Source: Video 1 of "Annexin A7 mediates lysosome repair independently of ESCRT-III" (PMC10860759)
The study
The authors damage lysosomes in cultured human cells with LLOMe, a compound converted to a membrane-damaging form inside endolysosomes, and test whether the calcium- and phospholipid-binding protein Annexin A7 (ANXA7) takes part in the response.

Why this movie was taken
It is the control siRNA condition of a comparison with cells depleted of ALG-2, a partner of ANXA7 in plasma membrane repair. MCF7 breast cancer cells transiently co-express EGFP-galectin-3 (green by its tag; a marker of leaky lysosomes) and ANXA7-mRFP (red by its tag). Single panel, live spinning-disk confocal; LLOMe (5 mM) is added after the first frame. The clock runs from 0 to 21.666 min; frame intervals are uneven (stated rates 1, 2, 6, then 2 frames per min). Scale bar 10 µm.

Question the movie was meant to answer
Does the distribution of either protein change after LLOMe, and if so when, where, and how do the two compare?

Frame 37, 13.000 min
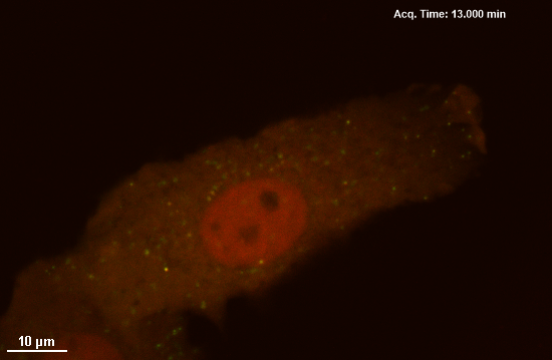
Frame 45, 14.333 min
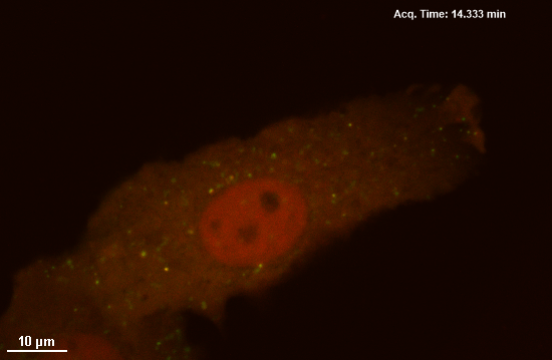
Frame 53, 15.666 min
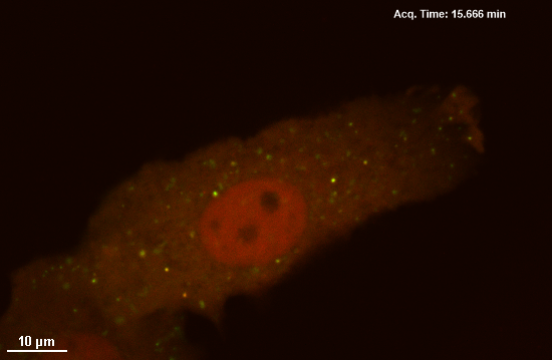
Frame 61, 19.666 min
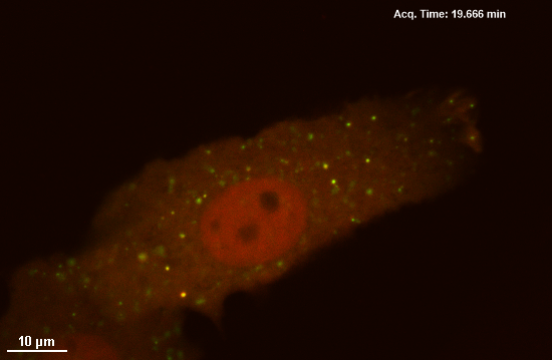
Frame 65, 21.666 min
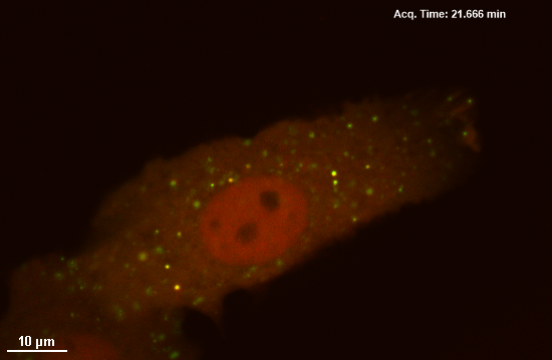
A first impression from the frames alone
One damaged organelle goes from ANXA7-rich to mixed to galectin-3-rich within about 5 min. A spot barely visible at 16.2 min is ANXA7-rich at 16.7-17.7 min, balanced by 18.7 min and galectin-3-rich at 21.7 min. It shifts little until a short late move. This is the clearest single-organelle case of ANXA7 building before the lectin. One inference is that a small calcium-leaking hole recruits ANXA7, then fails to reseal and widens to admit galectin-3. If so, ANXA7-rich colour would mark a brief stage in which the organelle can still be repaired, and puncta that convert would be repair failures. Lysosomes that reseal would show ANXA7 alone and then lose it; none is clearly seen here.

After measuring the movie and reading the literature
Annexin A7 fills one lysosome before galectin-3
On one damaged lysosome-like spot in one cancer cell, the repair protein Annexin A7 reached its full level about one to two minutes before the leak marker galectin-3 and then stayed, but most spots that could be timed gained both proteins within half a minute of each other.

The count first: two bright spots in one cell clearly gain ANXA7 before GAL3, this one and a companion near (295,187). Most spots that could be timed gain both within half a minute. The cause could not be tested, because the movie has no calcium, dye-leak or lysosome signal and no swapped tags.

When a lysosome is breached, calcium can leak out, while galectin-3 must get in and bind sugars inside. A calcium-binding protein might therefore arrive before the lectin. This spot behaves that way. Between 16.2 and 17.2 min ANXA7 rises from near background to most of its final level while GAL3 is only starting. Half-rise times differ by 1.0-1.5 min, or 2.1-2.3 min against the final GAL3 level. Clipping, crosstalk and sequential capture do not create this order; GAL3 puncta in the ANXA2 movie carry little red. The colours share one centre and move together.

The first description needs correcting. The organelle does not turn from ANXA7 to GAL3: ANXA7 amplitude is 176 at 17.7 min and 181 at the end. GAL3 is added to a retained coat. GAL3 is already climbing by 16.7-17.2 min, so onsets differ by about one frame and the main difference is filling rate. The faint spot seen beforehand is probably a dim GAL3 neighbour, though merging of two organelles is not excluded.

Several measurements go against a wider claim. Loose tracking gives a median lag of 0.01 min over 37 tracks. Strict tracking gives 9 of 16 within half a minute, 6 ANXA7-first, mostly weak, and 1 GAL3-first; one of the six has GAL3 peaking first by eye, and this filter does not list the event itself. In S2, 2 of 7 are ANXA7-first and 1 GAL3-first. In S3, 5 of 34 are ANXA7-first and 4 GAL3-first, so there is no bias.

A small hole that failed to reseal and widened is therefore possible but unmeasured. Slow GAL3 filling through one breach fits the same trace. No ANXA7-only spot that then faded was identified.

The source paper says ANXA7 forms puncta at vesicles 'becoming positive for GAL3'. Its Fig. 2 shows 0 and 15 min, before this event, and the passages read give no lag. The nearest paper opened shows TECPR1 several minutes before Gal3 on single lysosomes. What is left as new is small: the same kind of lag for ANXA7 on one or two organelles in one cell.

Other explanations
1) One breach, slow GAL3 filling, no widening (about 45%). For: GAL3 already rising at f55-56, smooth rise. Against: other spots fill both within 10 s. 2) Two organelles, ANXA7-rich and GAL3-rich, merging or swapping (about 15%). For: dim GAL3 neighbours within 1-2 spot widths; centres 0.5-0.8 px apart in f55-58 against 0.2-0.3 px in f59-60; 30 s frames, one plane. Against: dim spots remain nearby after the bright one moves; later co-motion. 3) Focus or z-entry (under 5% for the lag): raises both channels together; may explain the joint jump at f62-63. 4) Clipping, colour-table or fluorophore bleed (under 5%): half-rise of ANXA7 precedes clipping, subtracting crosstalk lengthens the lag, and in S4 GAL3 puncta carry little red (slope 0.057). 5) Sequential capture: cannot give a lag over several frames. 6) ANXA7 self-condensation that later meets a lysosome: not excluded, about 3%. 7) Selection of an extreme case from many spots with scattered lags: fits the counts; it does not remove the event but removes its generality.

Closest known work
Nearest opened: PMC10481663. Same: LLOMe, single lysosomes, an early factor (TECPR1) several minutes before Gal3, read as small ruptures. Differs: protein, HeLa cells, 1 mM LLOMe, quantified over experiments. PMC10860759 (source; opened): same proteins and movie; co-occurrence, not order. PMC13465087 (review; opened at search terms): ANXA7 recruited within 15 min; Gal-3 only after 40 kDa dextran release, annexins A1/A2 after 10 kDa release; no ANXA7-GAL3 order in the passages read. PMC6213280 (Radulovic 2018): not available; CHMP4B before GAL3 known through a check. Yim 2022 (annexins A1/A2): only as citation and through the review. PMC6491720: not opened, abstract only. PMC13442042: opened at search terms, only a citation to Yim returned. Left as new: an ANXA7-before-GAL3 filling lag on one or two organelles in one cell.

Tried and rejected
A general ANXA7-before-GAL3 rule: not supported, medians near zero in S1, S2 and S3. ANXA7 leaving the organelle: rejected. Clipping, crosstalk or sequential capture as the cause of the order: rejected. Sustained ANXA7-only puncta that later fade (resealing): none identified in S1 cytoplasm by a scan of red-dominant peaks, which does recover this spot and its companion; scattered detections at the ruffled tip and in the nucleus were not followed. Automatic lags beyond 2 min in either direction: not trusted, weak or hopping tracks. S3 red-to-mixed candidates: 15 flagged, the 8 displayed not accepted, at most one or two suggestive. A small-scale strip sheet of all 37 tracks was too coarse to reclassify them by eye.

